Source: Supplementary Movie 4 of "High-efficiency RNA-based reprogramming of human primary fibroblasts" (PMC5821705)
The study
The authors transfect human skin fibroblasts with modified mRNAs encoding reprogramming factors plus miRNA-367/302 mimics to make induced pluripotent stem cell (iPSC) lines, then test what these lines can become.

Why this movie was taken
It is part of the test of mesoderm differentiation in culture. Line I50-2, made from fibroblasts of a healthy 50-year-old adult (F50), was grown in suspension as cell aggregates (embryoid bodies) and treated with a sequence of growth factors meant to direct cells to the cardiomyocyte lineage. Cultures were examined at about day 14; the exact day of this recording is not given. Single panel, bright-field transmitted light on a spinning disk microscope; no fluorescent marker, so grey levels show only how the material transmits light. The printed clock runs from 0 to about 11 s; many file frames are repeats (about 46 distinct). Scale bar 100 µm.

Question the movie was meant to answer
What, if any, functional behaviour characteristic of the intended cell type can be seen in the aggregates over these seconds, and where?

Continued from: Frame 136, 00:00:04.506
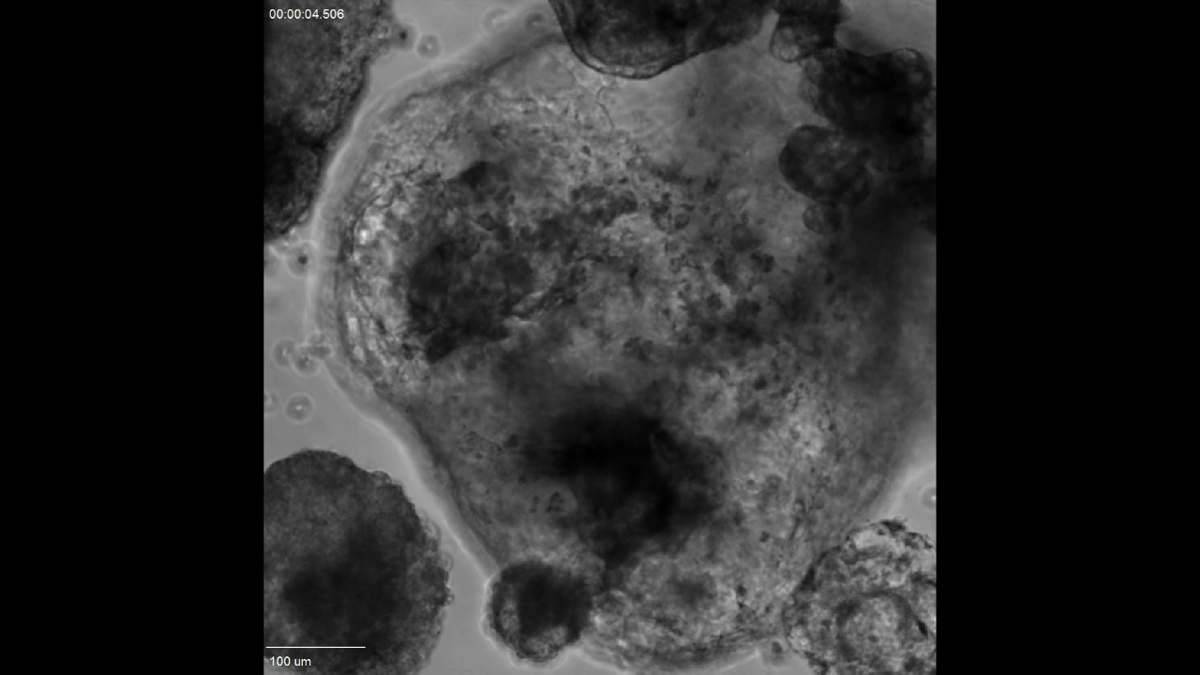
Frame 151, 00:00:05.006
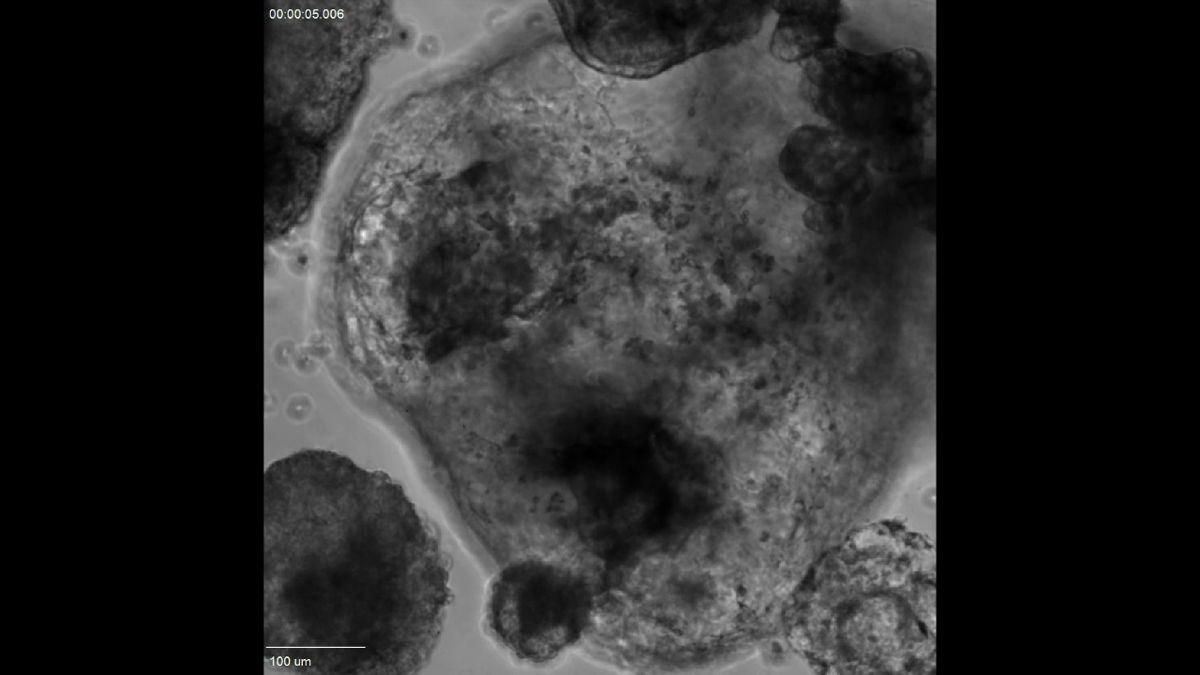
The contractile sites are back at rest and stay there for this half second. After the quick recoil, the first dense mass's rim and lower tip move outward by about half a micrometre at most, close to the limit of what these frames resolve. Its ragged upper corner, the open cleft along its inner lower side and the crisp tissue toward the outer layer are otherwise unchanged. The second dense mass settles too, and none of the neighbours begins to pull.

The first relaxation was caught midway, with a third still to go, while this one was nearly complete when sampled; both were finished within the next quarter to half second, so relaxation is repeating as well as shortening. The two recoils are about 2.5 to 3 s apart, matching the spacing of the onsets, which suggests that both contractions lasted about equally long. If these are cardiomyocytes, most cross-bridges have probably detached and the membrane is recovering before its next action potential. The earlier pause lasted nearly 2 s, so stillness now is expected and does not yet test regularity.

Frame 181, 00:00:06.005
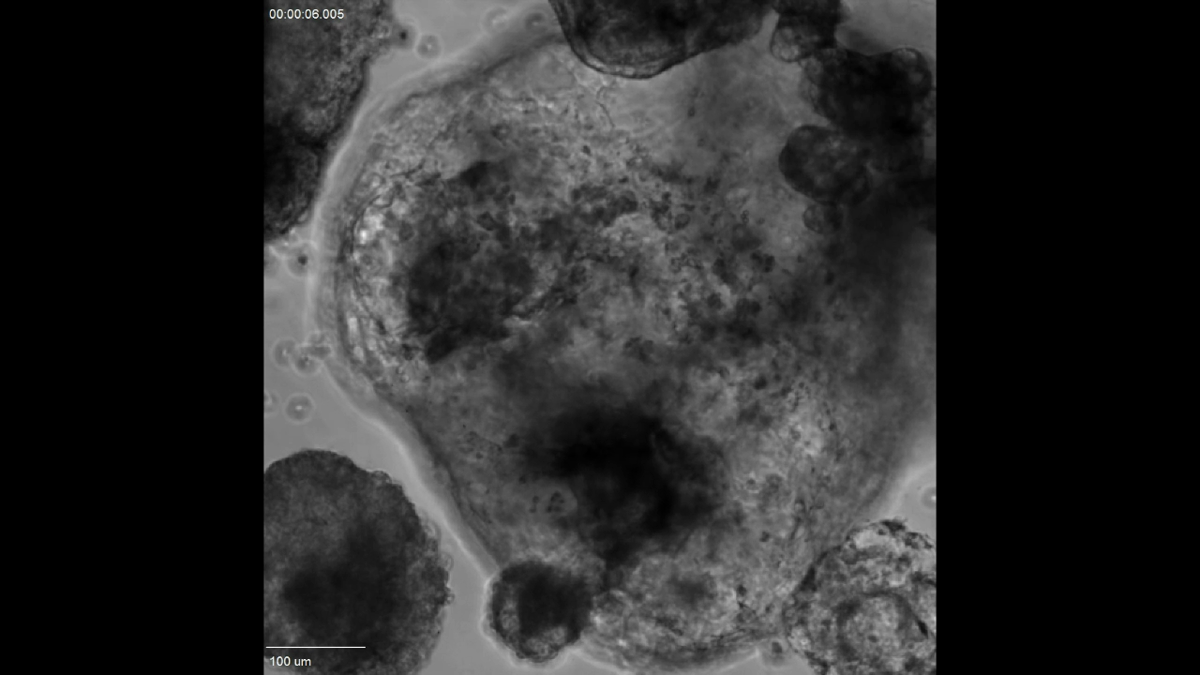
The contractile patch stays at rest for this whole second. The dense mass holds its ragged upper corner, its inner-lower cleft remains open and the tissue toward the outer layer stays crisp, with no further outward creep. The second dense mass, the outer layer and the neighbouring aggregates are also still, so no other site fires while this one is silent.

The patch has now been relaxed for about 1.5 s since its second recoil, still within the first pause of nearly 2 s. A markedly earlier third beat is therefore ruled out, but a steady rhythm is not yet shown. If these are pacemaking cardiomyocytes, calcium is probably low and the membrane is drifting toward threshold, neither of which is visible here. Returning to the same resting shape and holding it suggests that the contractions are not leaving lasting deformation. A regular rhythm still predicts the next pull near 6.5 s.

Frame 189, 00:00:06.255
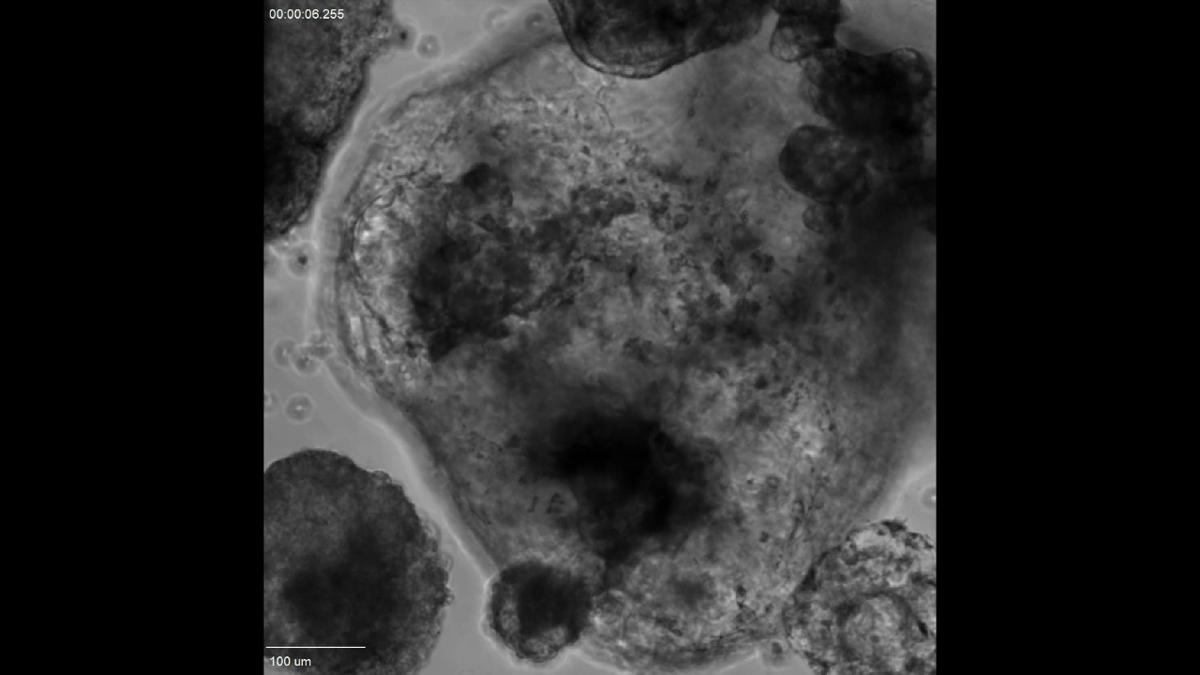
Both sites fire a third time, so the aggregate now shows a repeating beat. Between 6.0 and 6.26 s the first dense mass's upper rim and lower tip pull nearly 4 µm toward its centre and its outer-facing edge about 2 µm, its ragged upper corner rounds into a lump and its inner-lower cleft narrows. The second dense mass again closes from its top and sides, by up to 3 µm. Its upper edge moves away from the first mass while the tissue between them stays almost put, so passive tugging by the first mass cannot explain it; it probably contains contractile cells of its own. The neighbouring aggregates shift by little more than half a micrometre at most.

Onsets seen at about 1.0, 3.75 and 6.25 s give intervals of about 2.75 and 2.5 s, roughly 23 per minute. Similar spacing without visible stimulation suggests spontaneous pacing, with coupled cells at both sites reaching threshold, releasing calcium and shortening together. This strengthens the case for cardiomyocytes, though only sarcomere markers or electrical recordings could confirm their identity.

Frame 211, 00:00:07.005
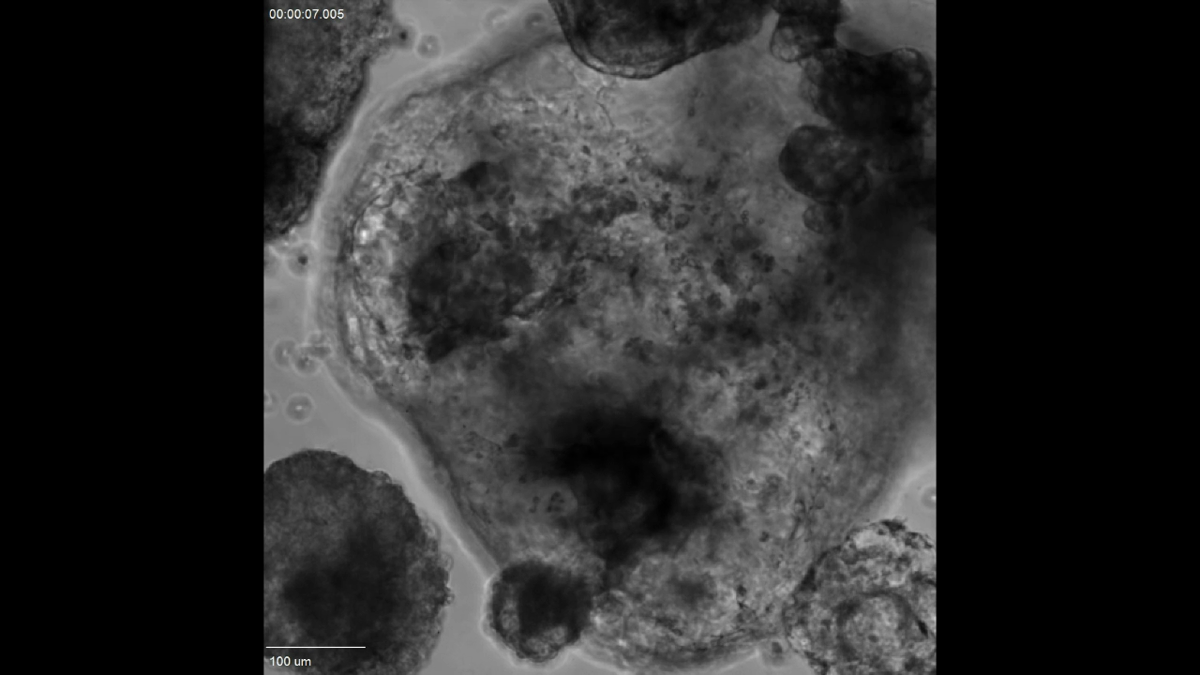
Both sites complete their third beat with the same sequence as before: a held contraction, slight early release, then quick recoil. They are most shortened at 6.5 s. By 6.76 s the first dense mass has given back about a fifth of its movement, under a micrometre at its rim and lower tip, and the second rather more. By 7.0 s the rim and tip have swung outward by about another 2.5 µm, the ragged corner is back and the cleft is wide, and the second dense mass has recoiled with it. The neighbouring aggregates shift by little more than half a micrometre.

All three pulls and recoils are first seen about 0.75 s apart, so contraction length is constant within the quarter-second sampling. That suggests each firing triggers a similar event: if these are cardiomyocytes, probably an action potential and calcium transient of similar length, with the early give marking the first cross-bridges to release and elastic tissue driving the recoil. The next pull should come near 8.75 to 9 s.

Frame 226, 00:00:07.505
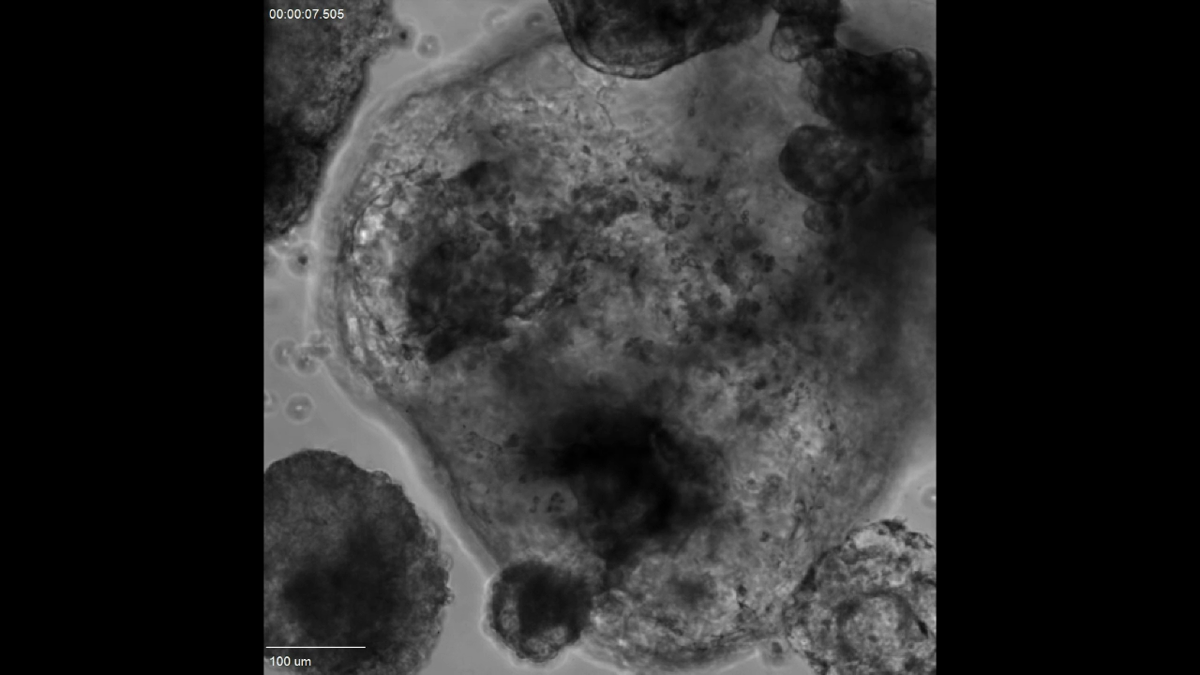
Both contractile sites finish their third relaxation and settle into rest. After the quick recoil seen by 7.0 s, the first dense mass's rim and lower tip drift outward by about half a micrometre, nearly all of it by 7.25 s, close to the limit of what these frames resolve. The second dense mass loses a similar small remainder. The ragged upper corner, open inner-lower cleft and crisp tissue toward the outer layer keep their resting form, and the neighbouring aggregates stay still.

A remainder also followed both earlier recoils, largest when the recoil happened to be sampled early. It is therefore probably the tail of the same release, as the last calcium is cleared and viscoelastic tissue finishes its recoil, rather than a separate step. The masses have now come back to nearly the same shape three times, which suggests elastic surroundings reset the contractile cells' length after each beat. Earlier pauses lasted close to 2 s, so this half second of quiet neither supports nor weakens the rhythm.

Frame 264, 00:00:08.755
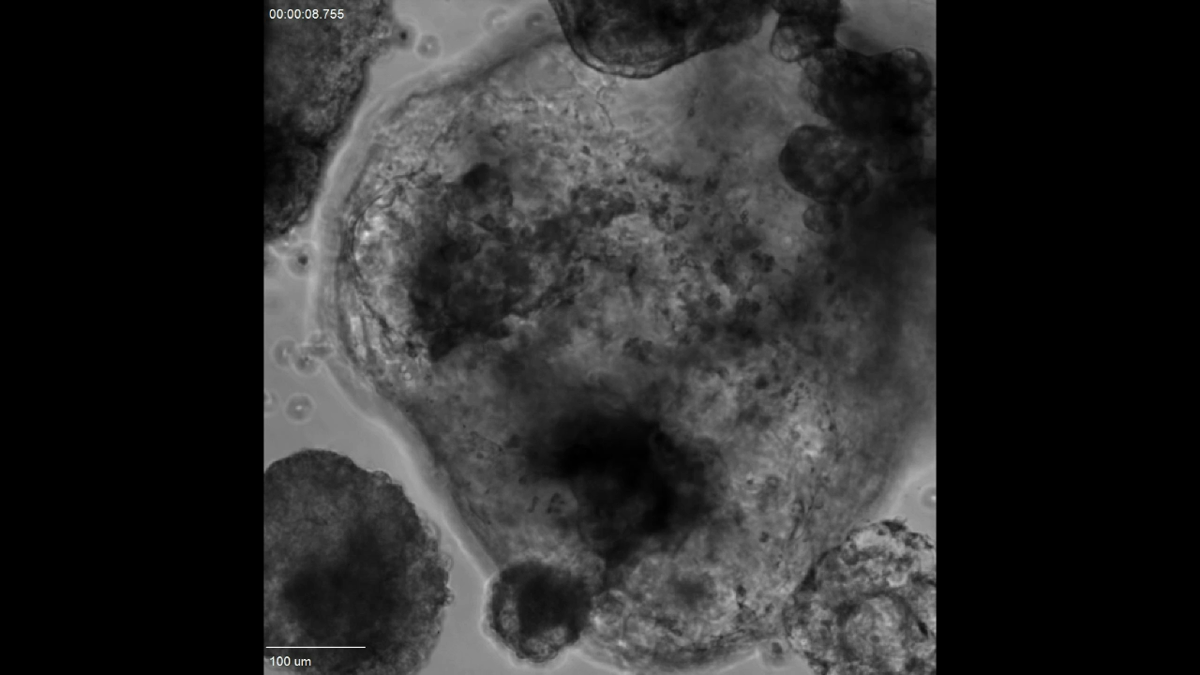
Both sites fire a fourth time, close to when the earlier beats predicted. They rest until about 8.25 s, a first trace of inward movement shows at 8.5 s, and by 8.76 s the pull is almost complete: the first dense mass's upper rim and lower tip are about 4 µm inward and its outer-facing edge about 2 µm, its upper corner has rounded into a lump and its inner-lower cleft has narrowed. The neighbouring aggregates shift by little more than half a micrometre.

Onsets at about 1.0, 3.75, 6.25 and 8.75 s give three intervals of 2.5 to 2.75 s, near 23 per minute. That regularity suggests one pacemaking source, probably cells whose membranes drift to threshold at a steady rate and recruit coupled neighbours.

The second dense mass, centred some 250 µm away, again closes on its own centre in the same quarter second. It has done so with every beat, so two contractile sites are probably linked electrically. In other cultures, fibroblasts lying between two cardiomyocyte networks could carry synchrony across (PMC3123623); a hidden bridge of cardiomyocytes is equally possible. A stretch trigger passed through the tissue is less likely but not excluded.

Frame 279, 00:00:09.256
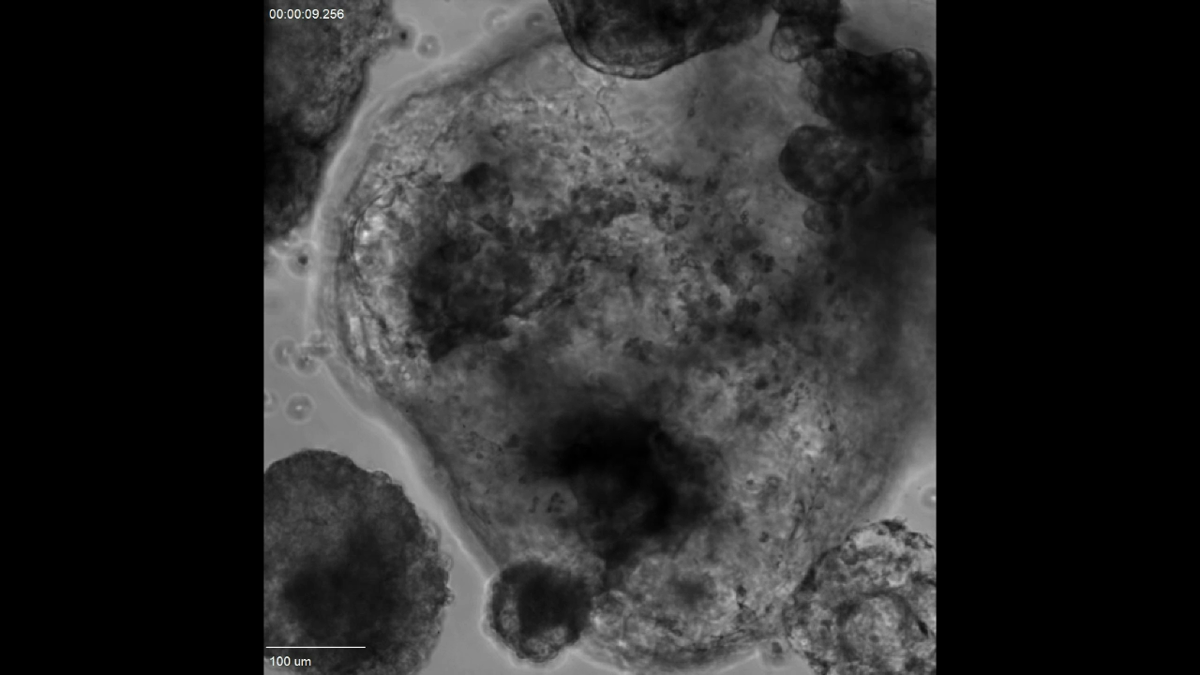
The contractile sites in the large aggregate hold their fourth contraction and start to let go, while a neighbour begins to move on its own. At 9.0 s both dense masses are at their most drawn-in. By 9.26 s the first has released about a quarter of its movement, about a micrometre at its upper rim and lower tip, and the second somewhat more; the upper lump stays rounded. The same slight release came about half a second after the second and third pulls, so force appears to follow a similar course from beat to beat. If these are cardiomyocytes, a sustained action potential and slowly falling calcium probably keep most cross-bridges cycling through this phase.

The neighbour pressed against the outer layer, the one that slid back at the start, now shifts about a micrometre along their shared border the other way. It was still through the second and third beats and this pull, so passive tugging by the large aggregate is unlikely. This may be the start of its own contraction. The large aggregate's quick recoil should appear by about 9.5 s.

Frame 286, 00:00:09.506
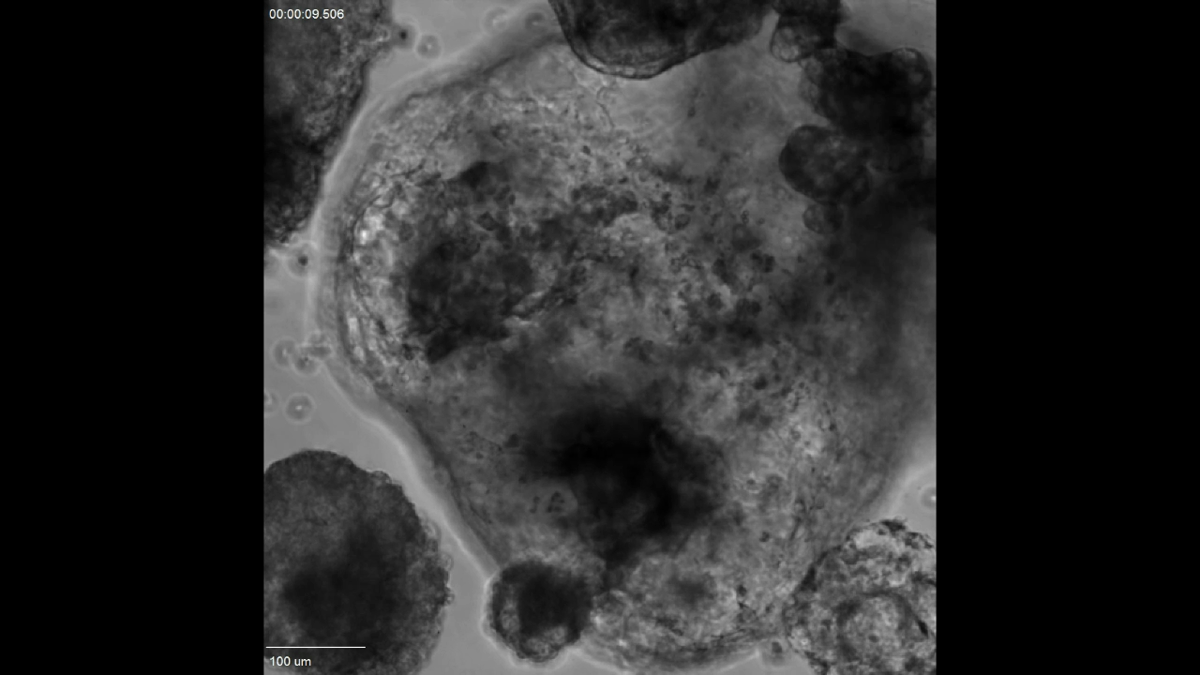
The large aggregate releases its fourth contraction just as the neighbour at its outer layer pulls. Within a quarter second the first dense mass's upper rim and lower tip swing back about 2.5 µm, its rounded lump flattens into the ragged corner and its inner-lower cleft reopens; the second dense mass recoils with it. This recoil again comes about 0.75 s after the pull, so both sites spend roughly 30% of each 2.5 s cycle shortened. If they are cardiomyocytes, repolarisation and calcium removal probably detach most cross-bridges at this step.

The neighbour jumps a further 4 µm, to about 5 µm at its border, and takes on nearly the same displaced shape it had when the movie began. Its border cells move more than its interior, so it deforms rather than drifts. A fast, repeated, local shape change suggests a second beating aggregate, firing out of step with the large one; contact between them evidently does not bind their rhythms. Because much of it lies outside the field, a pull from unseen tissue remains possible. The large aggregate's next pull is due near 11.25 s at the latest.

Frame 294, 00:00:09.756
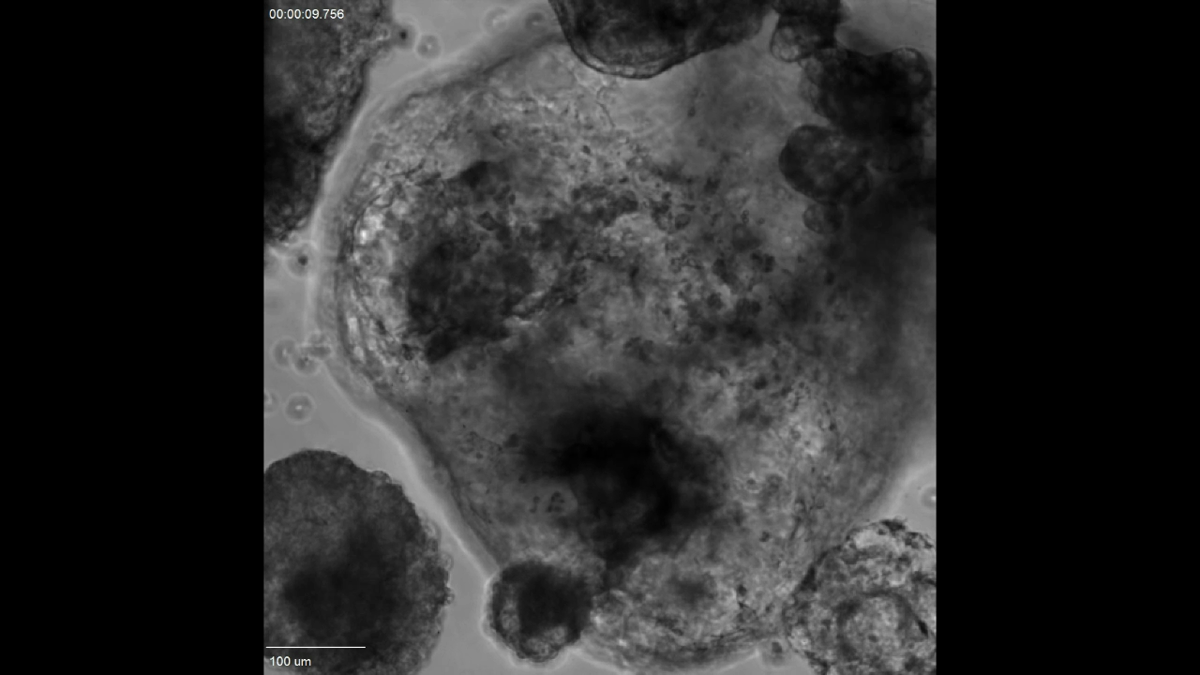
The large aggregate is essentially back at rest after its fourth beat, while the neighbour at its outer layer is beginning to relax. The first dense mass's upper rim and lower tip move outward by half a micrometre or less, and the second dense mass settles with them. Both masses have returned to nearly the same shape after all four beats, with no sign that contractions are building on each other or failing to release fully. If these are cardiomyocytes, calcium has probably fallen low enough that few cross-bridges still pull.

The neighbour has slid back by just over a quarter of its movement, leaving nearly 4 µm at its border. A rise within half a second and a start to the return within the next quarter second suit a muscle-like twitch better than a push from stray debris or flow, and the rest of the field shows no matching shift. If this aggregate also holds cardiomyocytes, its pull begins while the large aggregate is letting go, so the two must have separate pacemakers.

